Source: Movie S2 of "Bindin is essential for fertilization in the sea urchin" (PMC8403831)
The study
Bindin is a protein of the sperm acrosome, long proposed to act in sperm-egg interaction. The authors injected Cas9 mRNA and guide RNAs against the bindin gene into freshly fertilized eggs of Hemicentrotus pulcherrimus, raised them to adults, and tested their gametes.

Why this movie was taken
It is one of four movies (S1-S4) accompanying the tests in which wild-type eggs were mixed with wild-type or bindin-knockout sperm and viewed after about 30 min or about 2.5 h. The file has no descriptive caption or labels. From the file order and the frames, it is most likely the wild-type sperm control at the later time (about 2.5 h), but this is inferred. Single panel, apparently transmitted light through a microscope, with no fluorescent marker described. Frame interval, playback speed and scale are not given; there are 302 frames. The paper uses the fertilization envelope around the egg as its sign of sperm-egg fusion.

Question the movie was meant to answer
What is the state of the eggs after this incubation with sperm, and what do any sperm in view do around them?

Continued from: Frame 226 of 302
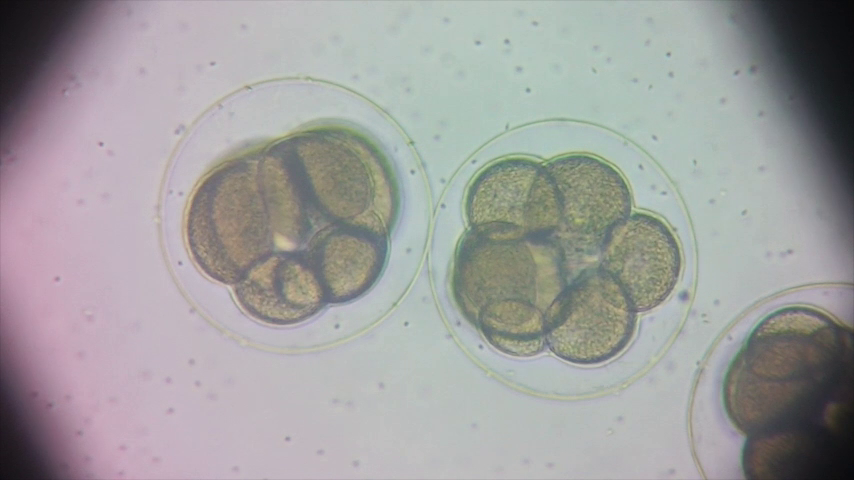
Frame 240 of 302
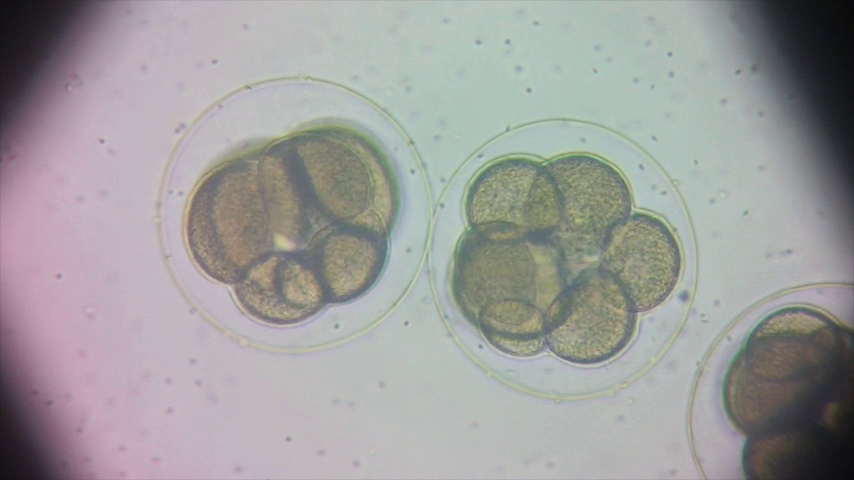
Two sperm come round to parts of the envelopes they, or others, have passed before. On the middle embryo's envelope, facing the open water, a refractile body becomes distinct on the outer side of the line and then stays there to the end of the interval. One appeared at the same place about a hundred frames earlier and went on to slide along the envelope, so this is probably a sperm arriving from the hidden side of a slow circuit. It lies outside the line, and nothing suggests entry. At the embryo farthest from the partly visible one, the circling sperm completes its outward turn and reaches the envelope line.

Faster sperm keep sweeping along the middle embryo's other sides. The probable sperm in the nearby water, most of the specks overlying the perivitelline space and the round body keep nearly the same arrangement. A motile minority is thus repeatedly meeting the envelope without getting through.

No furrow opens, and the paler patch in the middle embryo's outermost blastomere is still too indistinct to show mitotic progress.

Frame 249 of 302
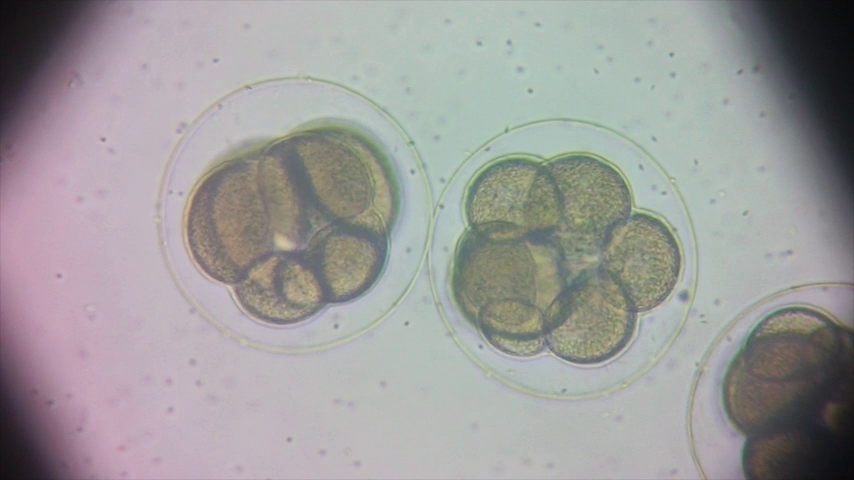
The circling sperm at the embryo farthest from the partly visible one swims along the envelope line, covering between one and two body lengths in nine frames. It starts as a dark body on the line and ends as a faint pale mark farther along, so the loss of contrast comes with travel. It is now on the outer arm of its loop, moving back toward the close pair of specks, which stay put. Nothing shows it entering the perivitelline space from here.

The refractile body on the middle embryo's envelope stays on the outer side of the line and begins to slide along it. Other sperm keep moving on that embryo's remaining sides.

In the seawater, most probable sperm keep their arrangement, while several above the embryos creep the same way by less than their own length. That fits continued weak drift of immotile cells, with some settled or stuck. The embryos remain between visible divisions, with no furrow and no change of contacts, as expected over nine frames.

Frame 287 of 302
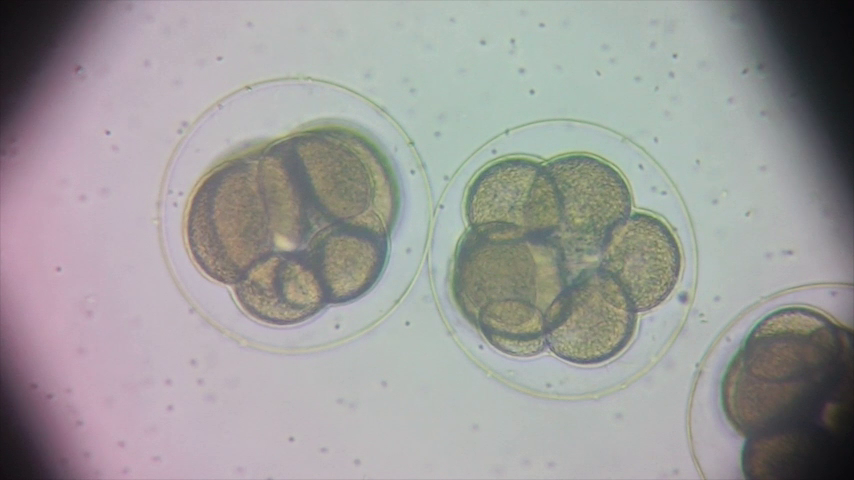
The same circuits repeat. At the embryo farthest from the partly visible one, the sperm disappears against the envelope line, then comes back into view beside the close pair of specks and heads inward again. On the middle embryo, the refractile body slides several body lengths along the outside of the envelope, as one did on an earlier pass, while faster sperm complete loops on other sides. At the partly visible embryo, a sperm follows the envelope one way and turns. Sperm that keep returning without ever stopping are held at the surface by their way of swimming, with no sign of binding to it.

The freer immotile sperm continue their slow creep. Several beyond and above the far embryo shift by about a body length, some slightly more, broadly the same way, while most between the middle and partly visible ones hardly move, which fits weak, uneven flow. The round body stays beside the outer blastomere.

No furrow opens, and the paler patch is no more distinct, so this longer stretch still gives no reading of mitosis.

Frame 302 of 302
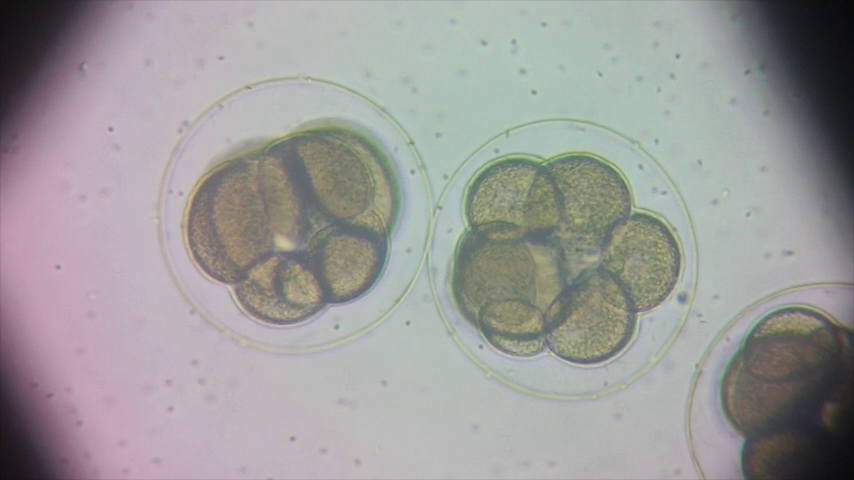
The embryos end the movie at the stage where it began, about eight cells: no furrow opens and no blastomere changes its contacts. The whole recording is therefore probably a short slice of one cell cycle, with the raised envelopes and divided cells recording fertilization that succeeded well before filming.

Sperm are still swimming at the end. At the embryo farthest from the partly visible one, the loose sperm leaves the close pair and runs inward and along the blastomere's border, starting the same circuit once more; each takes about a hundred frames. Others continue along the middle and partly visible embryos' envelopes. The immotile sperm in the open water above the far embryo drift by about their own length or less, while those lower down hardly move. No swimmer is seen to cross an envelope.

If this is the wild-type control, it shows that sperm from this batch could fertilize, that some stay motile, and that the cleaving embryos are closed to them. It does not show Bindin acting, because no sperm-egg attachment or fusion occurs on view.

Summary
Each embryo has already passed through fertilization. In sea urchins generally, Bindin, exposed by the acrosome reaction, is proposed to attach sperm to the vitelline layer and help membranes fuse. Fusion triggers cortical granule exocytosis, which raises a fertilization envelope that excludes later sperm. Those steps preceded filming.

At frame 1, both fully visible embryos have about eight blastomeres inside raised envelopes, and the third, partly visible, is also divided. None forms a new furrow through frame 302, so the movie probably covers a short part of one cell cycle; real time is unknown. The partly visible embryo slides toward the middle one by about 3% of an envelope diameter.

The sperm are a mixed population. At least two to eight at a time swim steadily, the fastest by about half a body length per frame, and many of these circle at the envelopes throughout. At the six envelope sites measured, the dominant rotation is clockwise as seen here. Circuits take from about 20 to about 100 frames. Marine sperm typically circle when they meet a surface (PMC7093112). Most other specks rest, or drift in a broadly shared direction by up to several body lengths over the movie. None visibly crosses an envelope.

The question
The eggs have become cleaving embryos, all three with raised envelopes, as frames 1 and 302 both show. By the paper's criterion, sperm-egg fusion succeeded earlier. Around them, motile sperm loop along the envelopes and cross the water, without a clear binding event or entry, among many immotile ones.

The movie answers the question partly. The embryos' state is clear, and so is swimming, but depth is not, so most loops cannot be placed on the outer or inner face of the envelope; one sperm on the middle embryo is seen on the outer side. About eight cells fits 2.5 h better than 30 min. In the companion files, S1 shows uncleaved eggs with raised envelopes, while S3 and S4 show eggs without raised envelopes although sperm move around them. That supports reading this movie as the later wild-type control, but the genotype remains an inference. Three embryos give no reliable fertilization rate. Bindin's role requires the knockout comparison. Bindin-null sperm of this species swim with wild-type speed and trajectory (PMC8566474), so swimming alone would not distinguish the genotypes.

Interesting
1. A round body stays beside the middle embryo's outer blastomere from frame 1 to 302, shifting by only about half its own diameter while free particles drift much farther. It could be a cell fragment trapped beneath the envelope, or a particle stuck outside. A focal series with membrane and DNA dyes would distinguish these.

2. The blastomeres show unequal, irregularly arranged profiles in both full embryos. Overlap at different depths is most likely; abnormal cleavage, for example from polyspermy, is a weak possibility. Three-dimensional imaging of membranes and DNA, with sperm dose varied and first-division spindles examined, would test this.

3. The sperm circle at the envelopes with a shared handedness but very different periods: about 30 frames on one side of the middle embryo, a little over 40 on another, and about 100 on the far embryo. The slower ones may be running out of energy, or may follow wider paths or be slowed by contact with the envelope. The movie does not separate these. High-speed imaging at several focal planes, with the sperm's age varied, would show which, and whether any circle inside the envelope.

